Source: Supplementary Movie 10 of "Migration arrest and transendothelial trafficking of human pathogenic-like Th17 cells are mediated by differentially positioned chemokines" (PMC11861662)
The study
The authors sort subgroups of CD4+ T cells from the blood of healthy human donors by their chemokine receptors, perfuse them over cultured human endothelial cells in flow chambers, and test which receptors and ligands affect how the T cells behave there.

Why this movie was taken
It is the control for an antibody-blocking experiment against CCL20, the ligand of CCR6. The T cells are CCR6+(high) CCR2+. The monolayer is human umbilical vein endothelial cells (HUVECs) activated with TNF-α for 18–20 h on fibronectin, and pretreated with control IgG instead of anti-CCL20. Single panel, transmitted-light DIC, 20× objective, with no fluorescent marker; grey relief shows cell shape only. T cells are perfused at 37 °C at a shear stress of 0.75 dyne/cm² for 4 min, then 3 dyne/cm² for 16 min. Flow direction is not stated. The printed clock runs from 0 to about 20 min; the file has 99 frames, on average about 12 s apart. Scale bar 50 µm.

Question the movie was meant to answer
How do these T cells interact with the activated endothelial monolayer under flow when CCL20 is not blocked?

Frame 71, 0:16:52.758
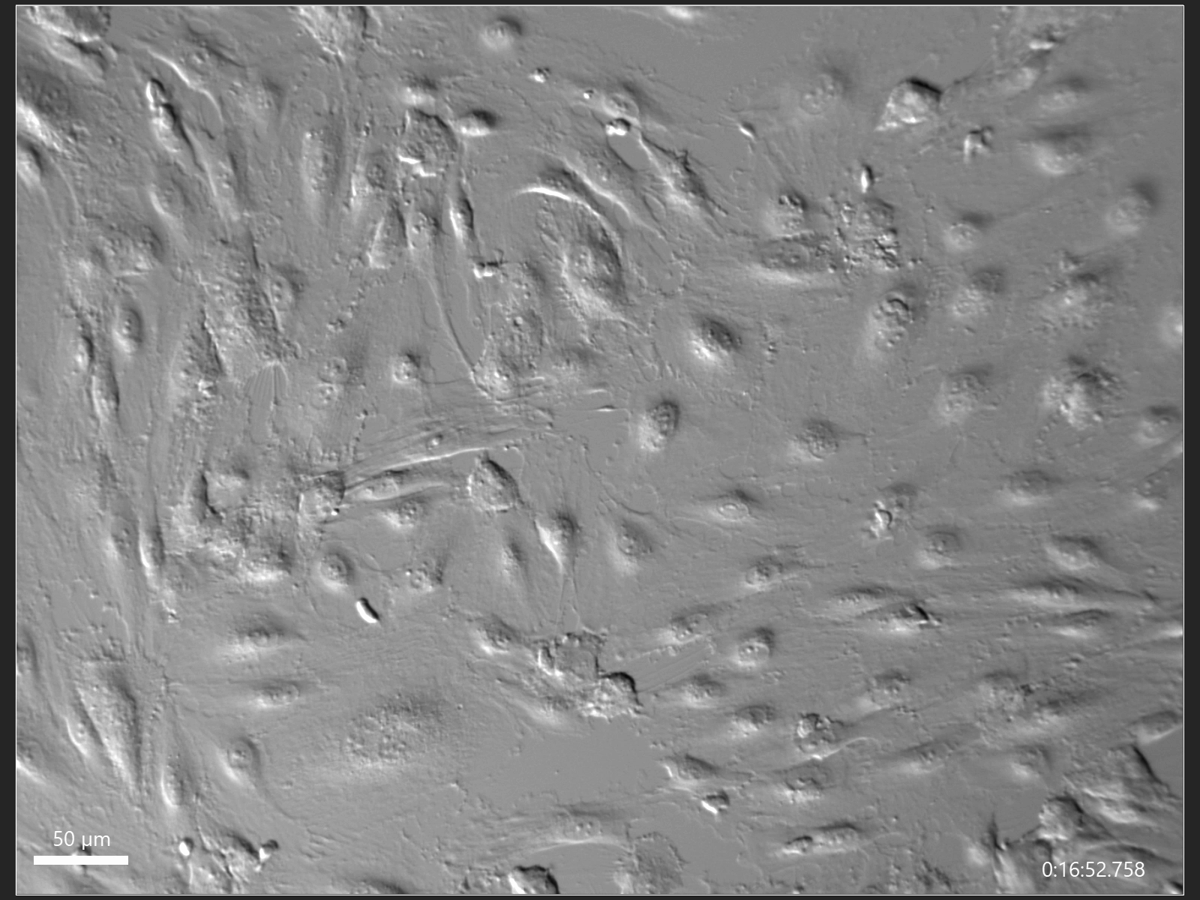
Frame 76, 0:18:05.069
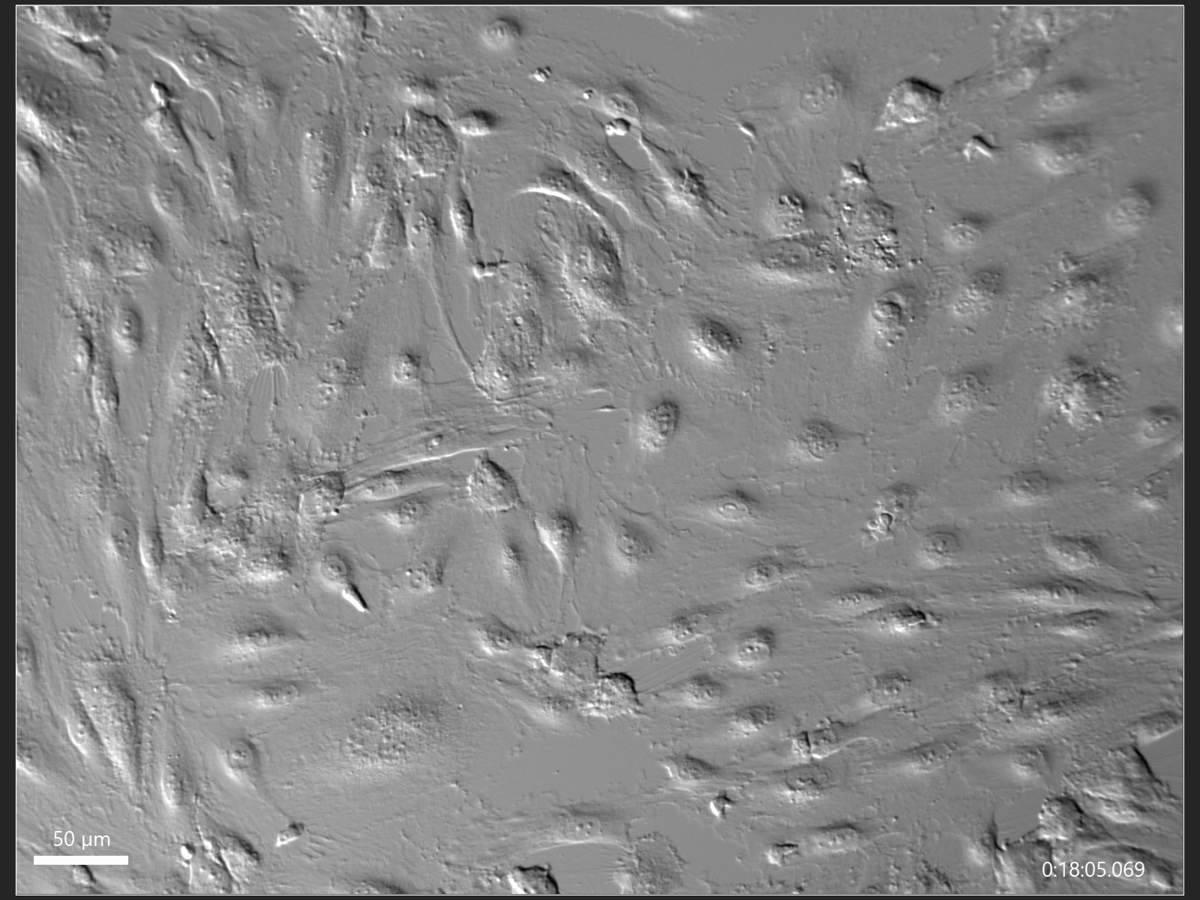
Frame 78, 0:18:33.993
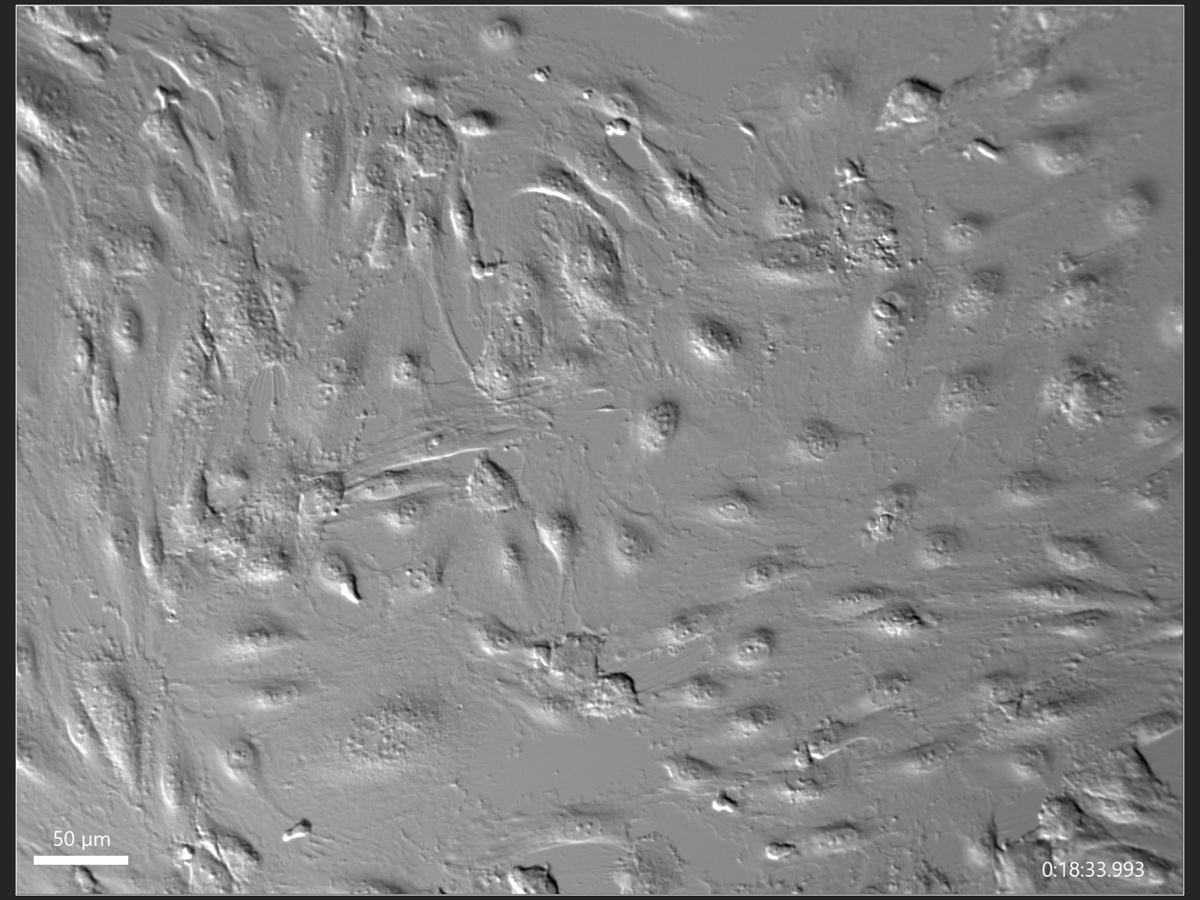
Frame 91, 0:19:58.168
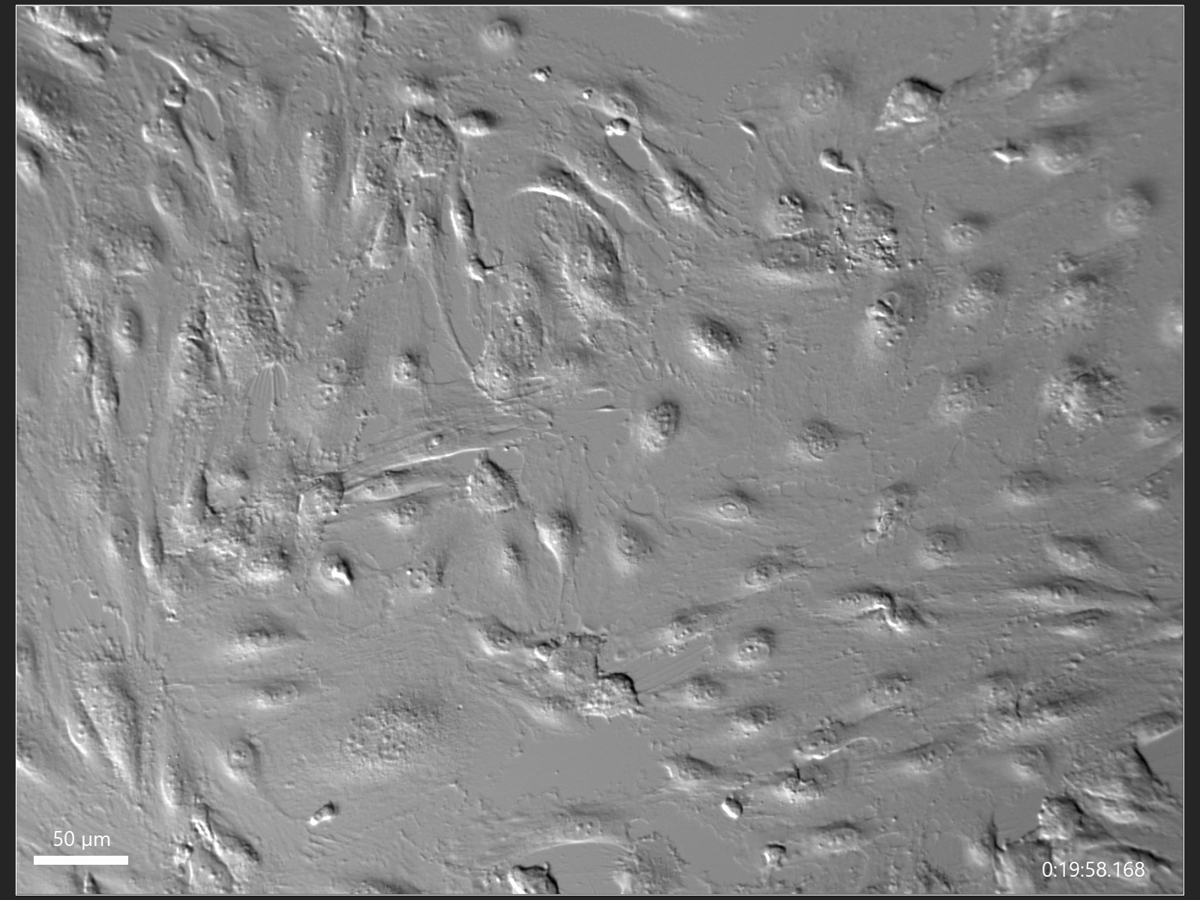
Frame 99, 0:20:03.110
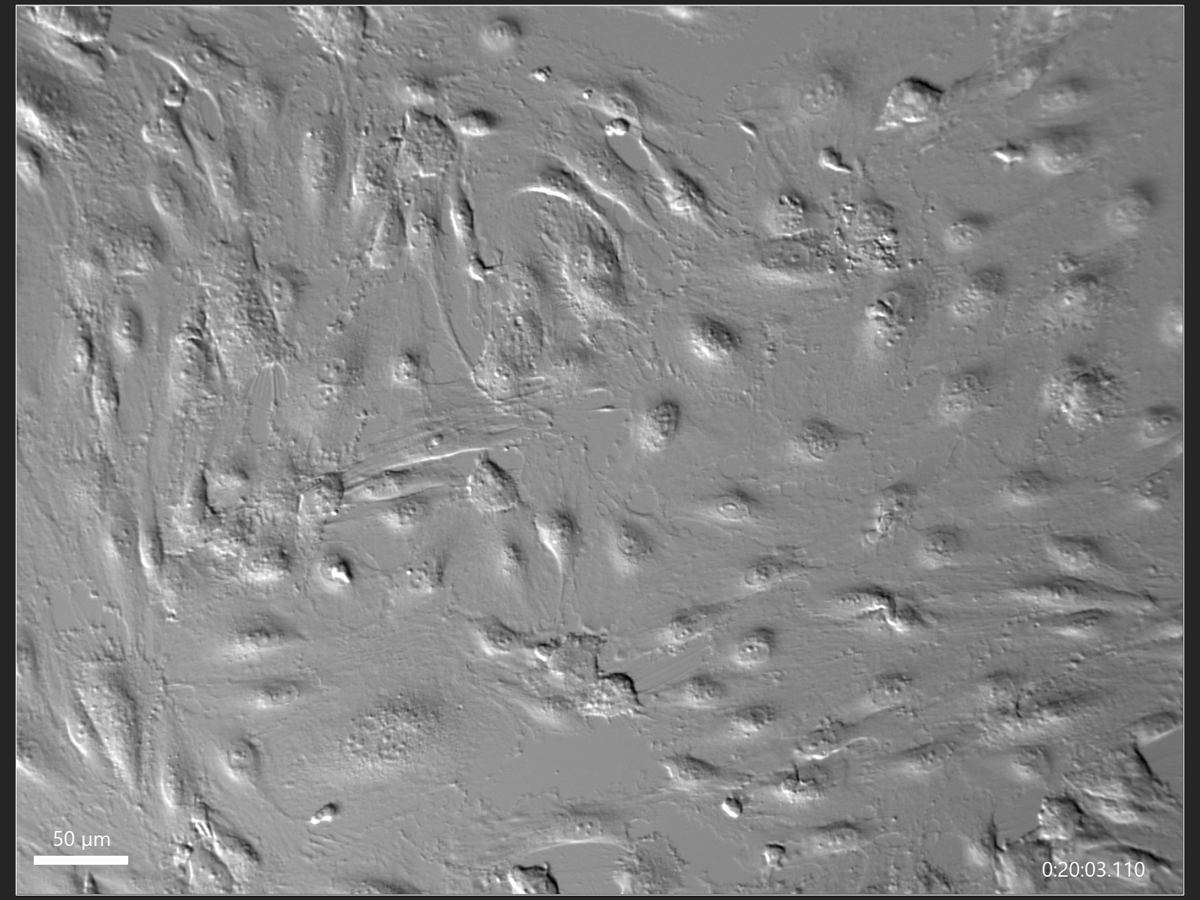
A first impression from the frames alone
A T cell that settled on a HUVEC nucleus gives way to a ring, then a radial, spoked structure over that nucleus. Frames: a T cell arrested nearby by about 2:53 reaches this nucleus by about 10:09 and shows only a lobed dark edge along it from about 11:22 to 15:26. Around 16:09-17:21 its raised outline almost merges with the nucleus. At 18:05-18:48 a round, lens-like ring sits on the nucleus. At 19:31 it begins to break into wedges, and from 19:54 to the end dark and bright spokes radiate from it. The notes record only the early fading to a dark edge. Known: T cells probe endothelium with podosome-like invasive protrusions and can cross through the cell body, and a cell squeezed beneath a nucleus can deform it. Inference: the spokes could be the ruffles or folds of a thin T cell on top, a T cell beneath or within the HUVEC, or wrinkling of the HUVEC nucleus pressed by the T cell. The ring could also be an endothelial vacuole or a membrane cup. DIC has no depth, so these cannot be separated here.

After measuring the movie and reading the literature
T cell crawls across an endothelial cell's nucleus
In one cell, the 'ring that breaks into spokes' is best read as a nucleus-like outline that was there before any T cell arrived, overlapped by the shaded edge and lobes of a T cell that crawls across it, above or below, until the recording stops.

What could not be tested comes first: depth, nuclear identity and nuclear deformation need z-stacks or IRM and a DNA stain, and this is one T cell on one HUVEC. The full ring-then-spokes sequence was found in 0 of 5 other movies opened, and three of those five were sampled sparsely or not at all.

The first reader saw a T cell settle on an endothelial nucleus and 'give way' to a ring, then spokes. The sequence is visible in sharp frames, but it is best read without a new structure.

The HUVEC already carries two round outlines, about 11-13 um across with nucleolus-like bars, in frame 1, most simply two nuclei. The T cell arrests to the upper right by 2:53, flattens, and moves as a dark edge to the upper body, meeting it around frame 58. The match of the outline's upper-right arc to its earlier image drops from 0.99 to about 0.5 at frames 66-70 and is back to about 0.85, within a pixel, by frames 82-99. The arc was chosen after the whole-outline template failed; the whole outline does not recover (0.39), nor does the nucleolar bar. Overlap with the T cell explains both, but so could slight deformation.

The 'spokes' are the T cell's narrowed dark edge, bright bands, a new leftward lobe and the old outline, appearing steadily from frame 76 to 83. Persistence is exaggerated: the last sixteen frames cover 9 s. The T cell remains followable to the end.

Whether it lies underneath is open. Darkening from 221 to 139 grey levels and folds left behind favour it, as does the frequency of transmigration in this control, scored by stepwise darkening. Against, relief rises again to 182-198 late on, and defocus does not discriminate. Control patches elsewhere also lost match, so loss of match alone proves nothing.

Movie 8 holds one related case, a lobed T cell with folds over a nuclear region, and a second T cell leaving folds at a cell margin. Movie 11 is marginal; the transmigration-blocked movies were sampled too sparsely to be controls.

T cells crawling beneath activated endothelium and meeting nuclei are described with DIC, IRM and labelled nuclei in PMC4800500, and flattened subendothelial crawling in PMC5810271. The source paper counts transmigration without describing nuclear contact in the passages read. I rate this an ordinary event with a striking appearance.

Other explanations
1) Thin T cell crawling on top with ruffles: about 0.3. For: relief regained at f78-99, nucleolar bar hidden. Against: earlier darkening and flattening, folds left behind. 2) T cell indents or wrinkles the nucleus, as an added component: about 0.2. For: bar not re-found, whole outline not recovered; lower body shifts 1-2 px. Against: arc returns within 1 px; the lower body's shift was already there at f48-58, before the T cell was over the upper one, and nearby control patches lose match too, with no T cell noted there (0.43-0.46 by f84-99 in two of three), so loss of match alone is not evidence of deformation. 3) New endothelial vacuole or membrane cup: about 0.03; the outline predates the T cell. The bodies being old vacuoles, not nuclei: about 0.1. 4) T cell inside the HUVEC body: about 0.05, untestable in DIC. 5) Focus, drift or splice artefact as the cause: under 0.03; sharp frames 76, 78 and 80-83 show the sequence; the change of frame interval only exaggerates persistence.

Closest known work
PMC4800500 (opened by keyword), the nearest: mouse CD4+ T cell blasts on TNF-alpha-activated endothelium under flow, DIC with IRM; DIC dark shadows vanish as T cells go under; under control endothelium most pass round nuclei with minimal deformation, under lamin-A-depleted endothelium they push and deform nuclei. Same: T cell-nucleus encounters in a flow chamber by DIC. Differs: labelled nuclei, depth confirmed by IRM, no ring or spoke wording in passages read. Left as new: only the look of one human T cell over one nucleus. PMC5810271 (opened by keyword): T cells flatten and slow beneath endothelium, guided by focal adhesions and stiff nuclei; not about nuclear appearance. PMC8167051, PMC8121105: search listings only, not opened.

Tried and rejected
A second HUVEC just below (about 890,510) was considered as the target: its T cell also flattens and leaves radial fine folds beside the nucleus from about f36-46, but timing and lack of a lens-like ring do not fit. Automatic segmentation merged T cell and nucleus after f42 and was replaced by hand positions. Whole-ring template matching moved onto the T cell after about f73 and never recovered; the arc-only template was then chosen after seeing this, so it is a post hoc test. Defocus as depth cue was inconclusive. Two searches for published folds left by transmigrating T cells gave no direct match.

